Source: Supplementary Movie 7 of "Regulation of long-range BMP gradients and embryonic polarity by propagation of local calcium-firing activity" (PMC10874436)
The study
The authors ask how the site of primitive streak formation is positioned, working mainly in chick embryos and also in human stem-cell embryo models and Drosophila, and they examine BMP and calcium signalling.

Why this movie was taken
It extends the calcium imaging to a human model. Human embryonic stem cells (line not stated) form clusters in gel pockets of a microfluidic device (microfluidic amniotic sac embryoids). Left panel: no BMP4 (control). Right panel: 50 ng/ml BMP4 supplied from one side. In this established assay, BMP4-facing cells become amniotic ectoderm-like and those at the opposite pole primitive-streak-like; without BMP4 a columnar cyst with a central lumen forms. The epiblast side is monitored. Cells were loaded with Cal-520, a dye that brightens when calcium rises; the description says colour represents fluorescence intensity, and the frames appear green. Spinning-disc confocal, after 24 h incubation; one image every 2 s for 12 min; corrected for bleaching. Clock in mm:ss, 00:00 to 12:00. Scale not given.

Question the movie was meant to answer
How does calcium signal behave over time in embryoids with and without BMP4?

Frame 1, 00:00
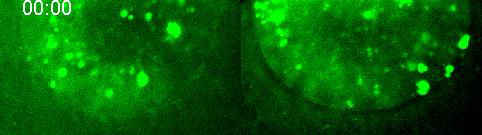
Each embryoid is a cluster of human pluripotent stem cells, organised as an epithelium around a lumen and modelling the early epiblast. Cells normally keep cytosolic calcium low by pumping it out or into the endoplasmic reticulum. Opening store or membrane channels raises it within seconds, and gap junctions can pass the signal to neighbours. Cal-520 reports such rises. BMP4 acts mainly through SMAD-driven transcription over hours, so after 24 h the movie probes how an already patterned tissue signals, not its first response to BMP4. The monitored epiblast side is the pole facing away from BMP4, where streak-like fate is expected.

At the start, both tissues hold a low, diffuse signal. In the control it forms a hazy curved band bordering a darker interior, probably epithelium around the lumen. The BMP4-treated embryoid has a smooth, rounded outer boundary, with diffuse signal extending through the tissue inside it. Compact bright bodies stand out in both, including several near the margin of the treated embryoid. They could be cells caught with high calcium, but dying cells, debris or dye trapped in organelles would look the same. Only a rise and fall over time would identify signalling. Uneven dye loading and focus also prevent reading resting calcium directly from brightness.

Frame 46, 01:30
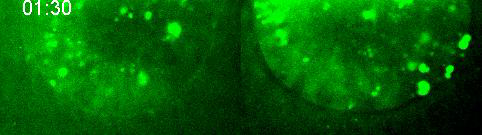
The BMP4-treated epithelium brightens slowly along its brightest flank. Cal-520 there climbs by nearly a fifth, mostly after 00:30, and the haze extends inward without falling back or crossing the tissue as a front. A slow, shared calcium rise would fit. But the streaks just inside the outer boundary, probably elongated epithelial cells, sharpen over the same time, and one small body slides inward early on, so tissue shifting in depth explains it at least as well. The brightest bodies near the margin look constant, but they saturate the display, so their steadiness cannot separate sustained high calcium from dying cells, debris or trapped dye.

In the control, several compact bodies within the epithelial band fade without a preceding rise, and one deep in the band loses most of its contrast by 01:30. The haze around it fades far less, so general dye bleaching is a poor explanation. Bodies leaving focus, dying cells losing dye, or cells clearing earlier calcium could each do this. Only one control patch behaves like a transient: close to the embryoid's outer edge, it brightens and fades within about 10 s around 01:08. It is small and faint, nothing around it responds, and it could be a single brief calcium spike.

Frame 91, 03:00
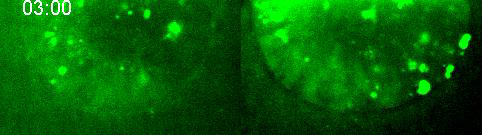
The BMP4-treated tissue keeps brightening beside its brightest flank until about 02:25, when the diffuse Cal-520 signal that had been extending inward levels off. A slow, shared calcium rise in that group of cells, perhaps sustained by store release and entry through membrane channels, would fit. So would tissue moving in depth: a compact body there changes shape and blends into its surroundings, and the margins between neighbouring elongated cells look sharper.

On top of this slow rise, a patch of epithelium just inside the outer boundary brightens by about 9% for roughly 20 s, peaking near 02:16. That time course suits a calcium transient. However, the far rim of the embryoid brightens in the same seconds, as a short shift in depth would produce, so it is only a possible one. No wave crosses the tissue.

In the control, most compact bodies in the epithelial band go on fading, while one beside the darker interior steadily brightens. These opposite, lasting changes fit cells or debris shifting through the focal plane, and no control cell shows a rise and fall.

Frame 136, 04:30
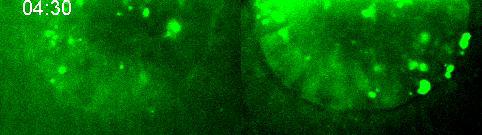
The BMP4-treated epithelium is still mostly quiet, with only weak hints of calcium transients. A patch within the brightest flank rises by about a tenth, peaks near 03:54 and sinks back over the next 20 s or so. The compact triangular body beside it slides inward just before, from about 03:35 to 03:50, so tissue movement probably accounts for much of this rise. A cleaner candidate is one thin, elongated strip further along the epithelium, which brightens by roughly 7% for 12 to 16 s around 04:14. Its shape and speed suit a brief store release in one elongated cell, cleared by pumps, but it is barely above the fluctuation of its surroundings.

The diffuse glow beside the flank neither spreads further nor sends a front to its neighbours. A glow this persistent could reflect sustained calcium entry, but uneven dye loading or a lasting shift in depth fits at least as well. The elongated cells keep their dark margins, as expected of an intact epithelium.

The control shows no transient in this interval. A few bodies in its epithelial band dim gradually, with no preceding rise and no response in adjacent cells.

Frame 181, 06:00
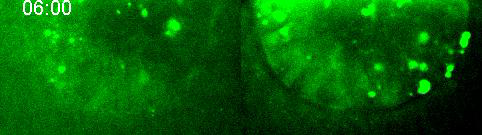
One elongated cell, or a small cluster, in the BMP4-treated epithelium fires a clear calcium transient. Cal-520 signal in a wedge with its narrow end pointing into the tissue climbs from about 04:44, peaks at 05:16 roughly 15 to 20% above its starting level, and spends about 25 s above half of that rise. The rise and fall over tens of seconds fits release from the endoplasmic reticulum, perhaps through IP3 receptors, followed by pumping back into stores or out of the cell. Neighbouring tissue does not move or refocus at that moment, so a calcium change is the best reading.

The wedge does not fire alone. A neighbouring elongated strip and a patch at the wedge's inner end brighten weakly 15 to 25 s earlier, so the signal may have entered from adjacent cells. A compact patch deeper in the embryoid, well separated from the wedge, flares by a similar fraction at 05:20 and fades within about half a minute. The wedge then brightens again, more weakly, at 05:48, only 32 s after its peak. Repeats this close suggest the oscillations produced when calcium feeds back on its own release, although this movie does not test that mechanism. No wave runs on across the tissue.

The control shows no comparable transient; one small body in its band just fades.

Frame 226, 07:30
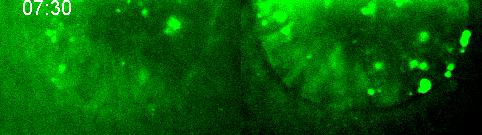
The same wedge of BMP4-treated epithelium fires again, more strongly: Cal-520 signal there rises from about 07:12, peaks near 07:24 a little over 20% up, and is already falling at 07:30. The main flares are thus about two minutes apart, and a weak repeat near 06:08 falls between them. A cell or small cell group that returns to rest and fires again is behaving as a calcium oscillator, probably releasing and refilling its stores. Debris or a slow depth change would not repeat in the same outline.

Other cells join in. An elongated strip on one side of the wedge brightens weakly near 06:24, and another on the opposite side rises by about 11% at 06:54 and fades within some 20 s. Just before the large flare, from about 07:06, a cap of signal appears at the wedge's inner end and overlaps its neighbour; the wedge itself follows 10 to 15 s later. Calcium could start at that inner end, or pass in from the adjacent cell through gap junctions. The frames cannot separate these.

The control stays quiet. Its largest compact body slowly changes outline, and some smaller ones in the epithelial band blur or dim, as expected if cells or debris shift in depth.

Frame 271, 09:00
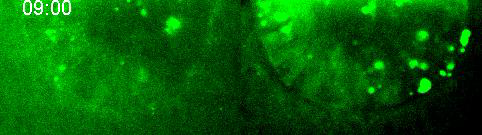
Calcium activity in the BMP4-treated epithelium now appears in one cell group after another. The wedge returns to rest by about 07:40. A strip of elongated cells between it and the brightest flank then brightens by about 9%, peaking near 07:50. At 08:10 a compact patch inside that flank, next to the triangular body, switches on abruptly. It reaches about 17% above rest at 08:20, stays high for nearly 40 s and fades by 09:00. Cells beside it rise weakly near 08:30, and another patch further along the flank flares near 08:58, together with a smaller one near the outer boundary.

Successive peaks move from the wedge along the flank in steps of roughly half a minute. That order could reflect slow signalling between neighbours through gap junctions or a secreted messenger, but independent firing by chance is possible because no continuous front is seen. In fly wing discs, local spikes confined to neighbouring cells and gap-junction-dependent waves both occur (PMC5317010).

Near the opposite margin, one compact body stretches from about 08:12 and separates into two by 08:26. This is probably a dying cell fragmenting or loose debris shifting, not signalling.

The control shows only a faint, diffuse rise near its largest compact body around 08:10, without a cell's outline.

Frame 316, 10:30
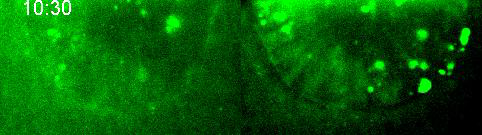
The wedge in the BMP4-treated epithelium fires once more. The patches that were bright at 09:00 fall back within about 10 s. Weak, broad brightening then spreads over the inner part of the flank, with a strip of elongated cells rising near 09:22. The wedge follows with a peak at 09:42, about 10% up and some 25 s wide, a little over two minutes after its last large flare. The weaker response could mean that its calcium stores have not refilled fully or that less trigger reached it; neither is tested here. An elongated strip on the far side of the wedge also rises weakly near 09:04 and 09:44.

Under these pulses, diffuse Cal-520 signal beside the brightest flank sinks after about 09:55 and is clearly lower by 10:30. Pumps clearing calcium could contribute, but inward streaks lower along the flank stand out more as the haze declines, so less out-of-focus light explains this slow part at least as well.

The control, largely silent until now, shows one small event. A narrow strip lying across its epithelial band brightens by about 7% around 10:26 and halves within a few seconds. Its elongated outline suggests a single cell firing, so calcium transients without BMP4 are probably rare and weak rather than wholly absent.

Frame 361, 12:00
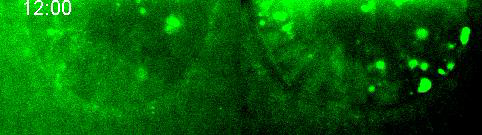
The BMP4-treated epithelium keeps signalling locally for part of this last interval. A strip of elongated cells between the wedge and the brightest flank rises by about 8% near 10:36. At about 10:55 the patch within the flank that flared near 08:58 brightens again by roughly 10%, with a width of some 24 s. A second firing after about two minutes resembles the spacing of the wedge's large flares, so separate cell groups appear to share a similar slow recurrence. After about 11:15 the tissue shows little beyond small fluctuations, and no wave crosses it at any point.

The diffuse signal between the elongated cells goes on weakening, while the dark gaps between them stand out. Pumps could be clearing calcium, but less out-of-focus light or residual bleaching would look the same.

The control shows no further transient. A faint rounded contour can now be followed around both its epithelial band and its darker interior, so it is probably the embryoid's outer edge, with the lumen inside.

Across 12 minutes, about a dozen local rises, clearest from 05:16 onward, mark the BMP4-treated tissue, against at most a few faint ones in the control. This supports sparse, recurrent calcium activity with BMP4, within the limits of one embryoid per condition.

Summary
Human pluripotent cells in each embryoid form an epithelium that keeps cytosolic calcium low. Opening store or membrane channels raises it within seconds, pumps restore it, and gap junctions can pass the signal on. Cal-520 reports these changes. After 24 h, BMP4 should already have altered cell fate through transcription, so the movie samples ongoing behaviour, not the first response.

In the BMP4-treated embryoid, the first minutes show slow brightening along one flank and only weak, ambiguous brief rises (02:16, 03:54, 04:14). Clear transients follow. A wedge of epithelium, probably one elongated cell or a few, fires at 05:16, 05:48, 07:24 and 09:42. A separate deep patch fires at 05:20, elongated neighbours at 06:54, 07:50 and 10:36, and patches in the brightest flank at 08:20, 08:58 and 10:55. Most rise by about 8 to 20% and last 15 to 40 s. No wave crosses the tissue. The control shows at most faint events: brief local rises at 01:08 and 10:26, and a diffuse one near 08:10. Most of its compact bodies only fade or blur. Bleaching correction and depth changes make slow trends in either panel unreliable as calcium readings.

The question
The BMP4-treated epithelium shows recurrent, local calcium transients, from about 05:00 until 11:00, while the control is nearly silent. The difference is unlikely to come only from haze, because a flare half as strong as the wedge's at 05:16 should still stand out in the control. It is not absolute, since the control strip at 10:26 looks like a weak transient in one cell. With one embryoid per condition, and focus and brightness differing between panels, the movie supports more activity with BMP4 but cannot give its size or show how BMP4 causes it. Single-cell traces from replicate embryoids would.

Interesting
First, the wedge's large flares come 2 min 08 s and 2 min 18 s apart, and a flank patch repeats after just under two minutes. Store release, refilling and renewed release could set this slow recurrence. Confidence is moderate that the events are calcium transients, low for a shared period. Longer recordings, and blockers of PLC, IP3 receptors or store refilling, would test it.

Second, between 07:24 and 08:58 the peaks move from the wedge through a neighbouring strip to successive patches along the flank, and weak signal at the wedge's inner end precedes its large flares. Neighbours may trigger each other through gap junctions or a secreted messenger, or may fire independently. Confidence is low. A membrane marker, faster volumetric imaging and gap-junction or purinergic blockers would separate these.

Third, compact bodies near the BMP4-treated margin stay bright throughout, and one separates into two by 08:26. Several saturate the display, so calcium changes within them would be hidden. They may be dying cells shed during patterning, or loose debris. Confidence is low. Live caspase and membrane-integrity reporters, counted in both conditions, would test it.

